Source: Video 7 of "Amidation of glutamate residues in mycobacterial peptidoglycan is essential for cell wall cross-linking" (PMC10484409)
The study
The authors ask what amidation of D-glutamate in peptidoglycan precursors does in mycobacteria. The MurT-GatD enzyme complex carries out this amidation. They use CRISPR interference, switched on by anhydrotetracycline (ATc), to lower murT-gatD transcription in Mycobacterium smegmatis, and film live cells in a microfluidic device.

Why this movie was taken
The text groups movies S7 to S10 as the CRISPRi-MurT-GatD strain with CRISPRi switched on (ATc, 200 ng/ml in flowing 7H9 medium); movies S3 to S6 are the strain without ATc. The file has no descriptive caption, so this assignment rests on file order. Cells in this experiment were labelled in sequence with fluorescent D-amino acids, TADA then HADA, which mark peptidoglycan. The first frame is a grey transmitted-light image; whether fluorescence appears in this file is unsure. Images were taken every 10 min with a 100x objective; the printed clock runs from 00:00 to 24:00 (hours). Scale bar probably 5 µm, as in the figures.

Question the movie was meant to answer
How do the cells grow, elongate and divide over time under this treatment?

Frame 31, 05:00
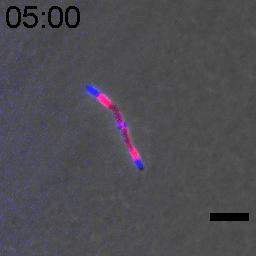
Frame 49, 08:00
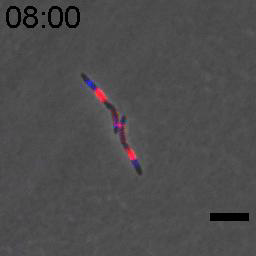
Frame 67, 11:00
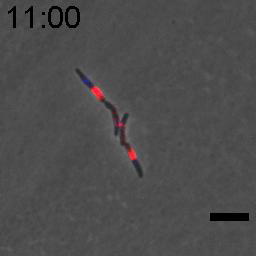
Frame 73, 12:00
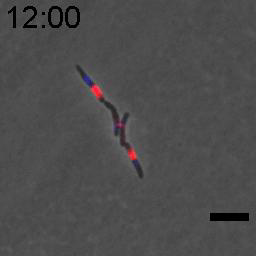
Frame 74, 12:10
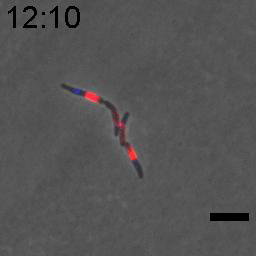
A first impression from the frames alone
One sister lengthens internally, between its TADA zone and the sister contact, hours before it separates there; the other sister does not. The notes place nearly all growth at the poles. Rough contact-sheet measurements give about 4.1 µm from the centre of the bend-side TADA zone to the sister contact at 03:20-05:00, 4.6 µm at 08:00, 5.0 µm at 11:00 and 5.3 µm at 12:00. The same distance in the kinked sister stays near 4.1 µm throughout. The roughly 1 µm gain coincides with a dark stretch, lacking the faint sidewall TADA, that appears just inside the bend-side TADA zone and widens from about 06:10 to 12:00. The path along the cell also grows, so straightening alone is unlikely to explain it. This could be pre-separation wall synthesis at the second division site, at a speed similar to the slowed outer pole. If real, it shows that part of the apparent polar slowing is a move of synthesis to an internal site, and it may explain why this sister separated first.

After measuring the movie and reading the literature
New wall widens an ordinary, slow second division
In a mycobacterium short of a wall-building enzyme, one daughter slowly adds about 1 µm of new wall at its next division site before it splits there; its sister and four of four untreated daughters also show unmarked wall at that site, so this looks like ordinary division and early pole growth running slowly.

What cannot be tested comes first: these files have no membrane or division-protein marker, so neither the moment of inner closure nor the cause of the slow break is known.

The lengthening is real. Mycobacteria grow at their poles, so a TADA zone should keep its distance from the old septal mark unless wall is inserted between them. In the bend-side sister that distance rises at 0.18 µm/h, about 1 µm over frames 38-73; contour and chord agree. A step at frames 34-37 is left out, since the display changes there. The new stretch is nearly free of TADA and the break falls inside it. The same method gives a flat line in a depleted sister of Video 9 that makes no gap.

The contrast between sisters fails as stated. The kinked sister gains only 0.3-0.4 µm along its axis, but it too has an unlabelled band from about frames 37-43, later offset, then two overlapping unlabelled poles. Both divide a second time. Growth past each other does not register in the axial measure.

Untreated cells do this too: 4 of 4 sisters in Videos 3 and 4 form an unlabelled gap and then kink or split within it. Their gap-to-break time is about 1-2 h by eye, against about 6 h here. That is one in-line pair, and depletion slows growth generally.

The rate is ordinary. Two new poles sharing 0.18 µm/h gives about 0.09 each; the first-division stubs grow at 0.11-0.17, and published young poles at about 0.15 ± 0.06. Daughters held by an outer ring that part in a V or straight are also known. My reading is septal wall followed by slow new poles of daughters still joined; the order of those two stages is inferred.

A shift of synthesis away from the outer pole is not established. Over frames 38-73 both outer poles grow alike, about 0.11 µm/h. Against that, the bend-side rate falls to 0.003 in frames 55-73 and the other only to 0.093, but that tip reading is unreliable late. Internal growth need not explain which sister parted first, because the kinked one was offset before 12:10.

Figure 3F shows this cell under ATc, and its 06:00 inset includes the first dark stretch, unmarked by any arrow. Figures S3 and S4 show the other cells. The passages read do not mention the second division site. What is left is a possible prolonged joining under depletion, which needs counts.

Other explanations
(1) Straightening, focus or threshold artefact for the whole gain: about 3%. Chord and contour agree; slope holds without the step at 34-37; same method gives a flat line in Video 9. It may explain the step.
(2) Septal-zone synthesis in one undivided cell (the first reader's wording) for the early phase, about 06:00-09:00: about 35%, a stage within the best explanation; not separable without a membrane marker.
(3) Synthesis moves from the outer pole to this site: about 10%. Outer poles of both sisters slow alike over frames 38-73 (0.112 and 0.114 µm/h) though internal gain differs threefold. Against my rejection: the bend-side outer rate itself falls from 0.156 (38-55) to 0.003 (55-73) while the kink side goes 0.148 to 0.093, which is the direction this rival predicts; but the bend tip reading is unreliable late (3.72 at frame 73, 4.45 at 79).
(4) Internal growth explains why this sister parted first: about 10%. The kinked sister was offset by about frame 60, before 12:10.
(5) Bleaching or label turnover makes the dark stretch: about 5%. It adds no length, and neighbouring wall keeps its label.

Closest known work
Nearest: PMC6978421 (opened, passages). M. smegmatis new poles grow slowly (about 0.15 ± 0.06 µm/h, lag about 2.9 h) before fast growth, and siblings stay in contact after division. Same: slow young poles at a similar rate. Differs: no depletion in the passages read.
PMC4999543 (opened, passages): after septation M. smegmatis daughters joined by a peripheral ring break fast, in a V or straight; confinement favours straight. Same: one pair kinks, one stays in line.
PMC3438161 (opened, passages): PBP1a septal spots precede pinching by nearly 3 h.
PMC12338722 (opened, passages): loss of TapA in M. smegmatis delays separation and gives chains; different gene.
PMC5430687 (abstract only): ami1 deletion gives chains and lateral branching.
PMC10484409: source paper.
Left as new: only a single in-line pair in MurT-GatD depletion adding about 1 µm over about 6 h before breaking.

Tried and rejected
Straightening: rejected. One-sided synthesis: rejected as a yes/no claim, though the axial gain does differ. Absence without ATc: rejected, 4 of 4 untreated sisters make the gap. General sidewall growth or method drift: rejected by the flat Video 9 sister; its readings after about frame 110 scatter (up to 4.99 µm) and were not used. Bend-side lengths after frame 75 discarded because the path bridges two cells. Dark-length values after about frame 51 not used because sidewall reference fades. The automatic phase notch jumped between 2.1 and 3.7 µm before frame 56, so its early timing is not used. Checks were script errors, rerun as 10 and 19.

